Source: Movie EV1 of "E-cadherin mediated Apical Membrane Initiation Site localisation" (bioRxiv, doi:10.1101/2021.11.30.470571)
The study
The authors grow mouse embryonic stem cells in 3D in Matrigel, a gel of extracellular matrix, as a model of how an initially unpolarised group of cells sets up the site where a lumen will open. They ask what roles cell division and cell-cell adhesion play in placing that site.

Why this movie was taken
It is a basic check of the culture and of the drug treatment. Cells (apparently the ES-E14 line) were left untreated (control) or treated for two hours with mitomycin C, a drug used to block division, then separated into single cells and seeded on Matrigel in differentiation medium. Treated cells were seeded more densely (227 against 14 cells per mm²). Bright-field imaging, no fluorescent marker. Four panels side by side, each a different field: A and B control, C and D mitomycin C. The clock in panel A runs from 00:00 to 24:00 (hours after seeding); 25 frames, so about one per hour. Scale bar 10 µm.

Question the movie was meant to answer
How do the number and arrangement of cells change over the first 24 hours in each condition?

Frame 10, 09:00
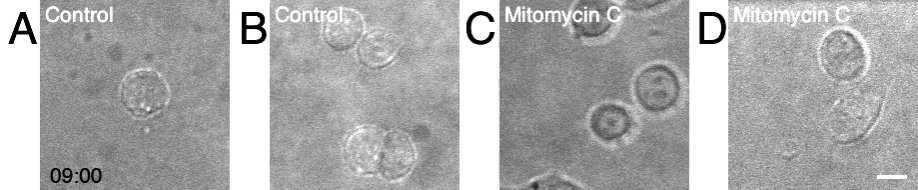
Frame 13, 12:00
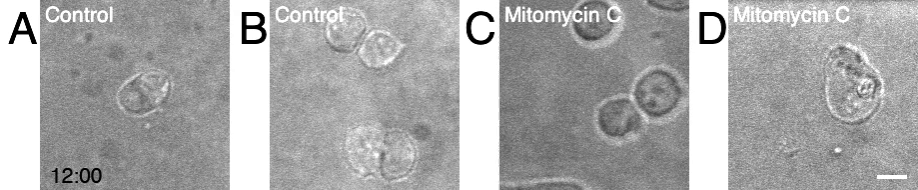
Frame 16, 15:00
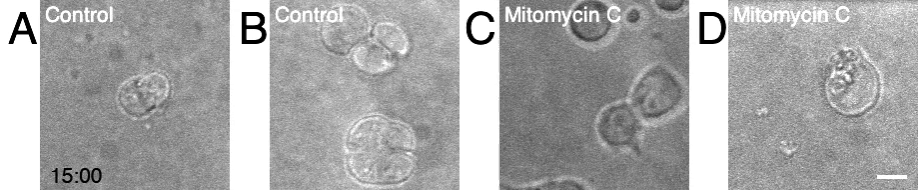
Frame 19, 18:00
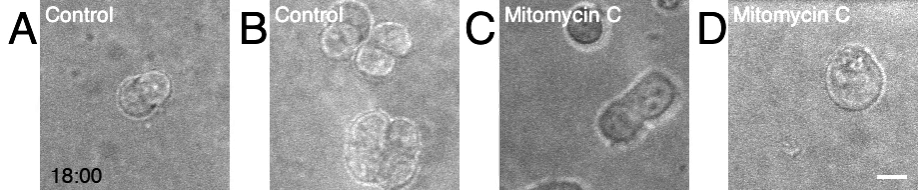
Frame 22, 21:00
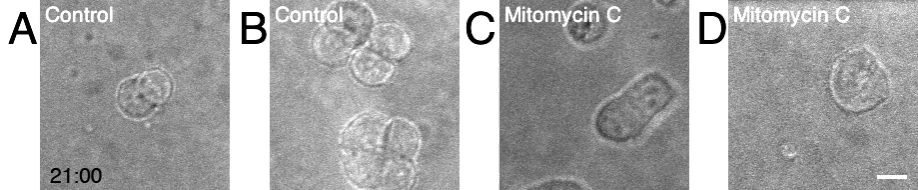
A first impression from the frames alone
Second divisions place new cleavage planes across the old sister contact, so granddaughters keep meeting at one centre. Seen: in the older pair, clefts enter at 15:00 roughly at right angles to the earlier sister boundary. In the younger pair, the lower daughter splits so that both of its daughters still touch the undivided sister. The fourth division (16:00-17:00) is tilted in depth and its plane is less certain. Inference: spindles lying parallel to the existing contact would let each new cell inherit part of it, keeping a common centre without rearrangement. Established: cadherin contacts can orient spindles in other epithelia, and the long-axis rule could also give this result. This bears directly on how division might place the lumen site, and the notes mention the right angle only as evidence for division.

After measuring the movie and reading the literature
Second divisions often cut across first contact
In three small clusters of mouse stem cells, four of five readable second-round divisions cut steeply across the contact left by the first division, but one was oblique and pushed a daughter cell outward before the cluster drew it back, so whether shape, polarity or chance sets the angle is untested.

What is missing comes first: these movies carry no spindle marker, no 3D angles and no early E-cadherin or LGN loss, so the cause of the division angle is untested.

When a stem cell divides in gel, its daughters share one contact, and the future lumen site forms at its middle. If each daughter divides across that contact, all four granddaughters inherit a piece of it. The first reader saw this in control panel B, and the sight is real. Of four second-round divisions in two clusters, three are readable and all three cut at about 81-85 degrees to the old contact. Two are synchronous sisters, one with only a shallow notch. The fourth overlaps in depth. By eye the old notch stays in place and four cells result, so rotation is unlikely; an automatic trace meant to prove it was too noisy.

The only other testable cluster, in Movie EV2 panel C, is mixed: one division at 75 degrees, one at 51. So the count is four steep of five readable divisions in three clusters. Random directions would give so high a mean with probability 0.003-0.017, depending on what is counted as independent, but the fields were chosen by the authors and the test was made afterwards.

"Without rearrangement" fails in that EV2 cluster. The oblique division pushes a daughter outward; solidity drops from 0.97 to 0.89, recovers to 0.95 in half an hour, and the cluster rounds up over hours. Compaction restored the centre there. Mitomycin clusters form a centre with no division.

Shape is the simplest cause, but only inferred. Four of five cells were elongated along the contact before dividing, so shape and contact cannot be told apart. Two of five fit shape poorly: an elongated cell that divided obliquely, and a nearly round one that divided steeply. Polarity and chance stay open. Direct E-cadherin/LGN pulling fits badly, since in MDCK and S2 cells it turns spindles perpendicular to the contact.

The paper shows these divisions, with the EV2 sequence as Fig 2D iii, but no text found, nor Figs 1, 2, 7, EV1, S1 or S2, measures the angle. The nearest known source, a review of cyst cultures, already states that the two-cell-stage spindle lies parallel to the lumen initiation site. What remains is a five-division example in mouse stem cells with one exception.

Verdict: a real, small-sample case of a known kind. A 3D angle series in wild-type and Cdh1-knockout doublets would decide.

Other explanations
1) Polarity or AMIS cue at the contact sets the spindle parallel to it, as reviewed for cysts: about 20%. For; polarised Golgi and centrosomes in the paper's doublets; the near-round EV1 cell. Against: PAR-6B clustering disperses at division and 1 of 2 planes is oblique in EV2 C; no polarity marker in EV1. 2) Chance plus choice of attractive in-plane fields: about 25%. For: 5 readable of 6 divisions, 3 clusters, two or more non-independent, hand-placed. Against: P 0.003-0.017 under a random null, which does not correct for selection. 3) Direct E-cadherin/LGN pulling at the contact: about 4%. Against: MDCK cells on E-cadherin sidewalls and DE-cadherin S2 cells orient spindles PERPENDICULAR to the contact, the opposite of 4 of 5 here; not tested in mESC. 4) Rotation of the lower pair imitating a new cleft: about 1%; four cells are present later and the notch looks fixed by eye.

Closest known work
NEAREST: PMC8959941 (opened, keyword passages), review; its Fig 1B legend says that at the two-cell stage the spindle orients parallel to the AMIS. Same geometric rule; differs in cells (MDCK/Caco-2 cysts). Left as new: only a live example in mESC doublets, 4 of 5 readable divisions, with one oblique exception followed by re-compaction. PMC8349555 (opened, passages): mESC colonies in 3D, geometry and contacts control division orientation and symmetry; no sister-contact angle in doublets in the passages read. PMC5216124 (opened, section read): E-cadherin/LGN, spindle perpendicular to contact. PMC9834401 (opened, passages): two-cell apical membrane needed for planar division in MDCK. PMC4303893 (opened, passages): MDCK spindle about 90 deg to cyst radius. PMC9753465 (opened, passages): published source. PMC4822036, PMC5668257 (abstract openings only). PMC5674875 not available.

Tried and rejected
Went against the reading: EV2 C oblique division (51 deg) and protruding daughter; EV2 C cell dividing about 32-38 deg off its long axis; near-round EV1 upper cell not predicted by shape; shallow left notch in the lower pair; fourth EV1 division unreadable. Failed method: automatic outline trace of the old notch, too noisy. Weak method: left/right brightness as a cell label, since the background shares the gradient. Excluded: EV2 C frames 21-25, a frozen 19:00 frame; EV1 panel A (one division round); EV3, EV4 (too late). Rejected: E-cadherin/LGN as a ready explanation (published direction opposite). EV2 C solidity did detect the protrusion visible by eye, so that measure works.

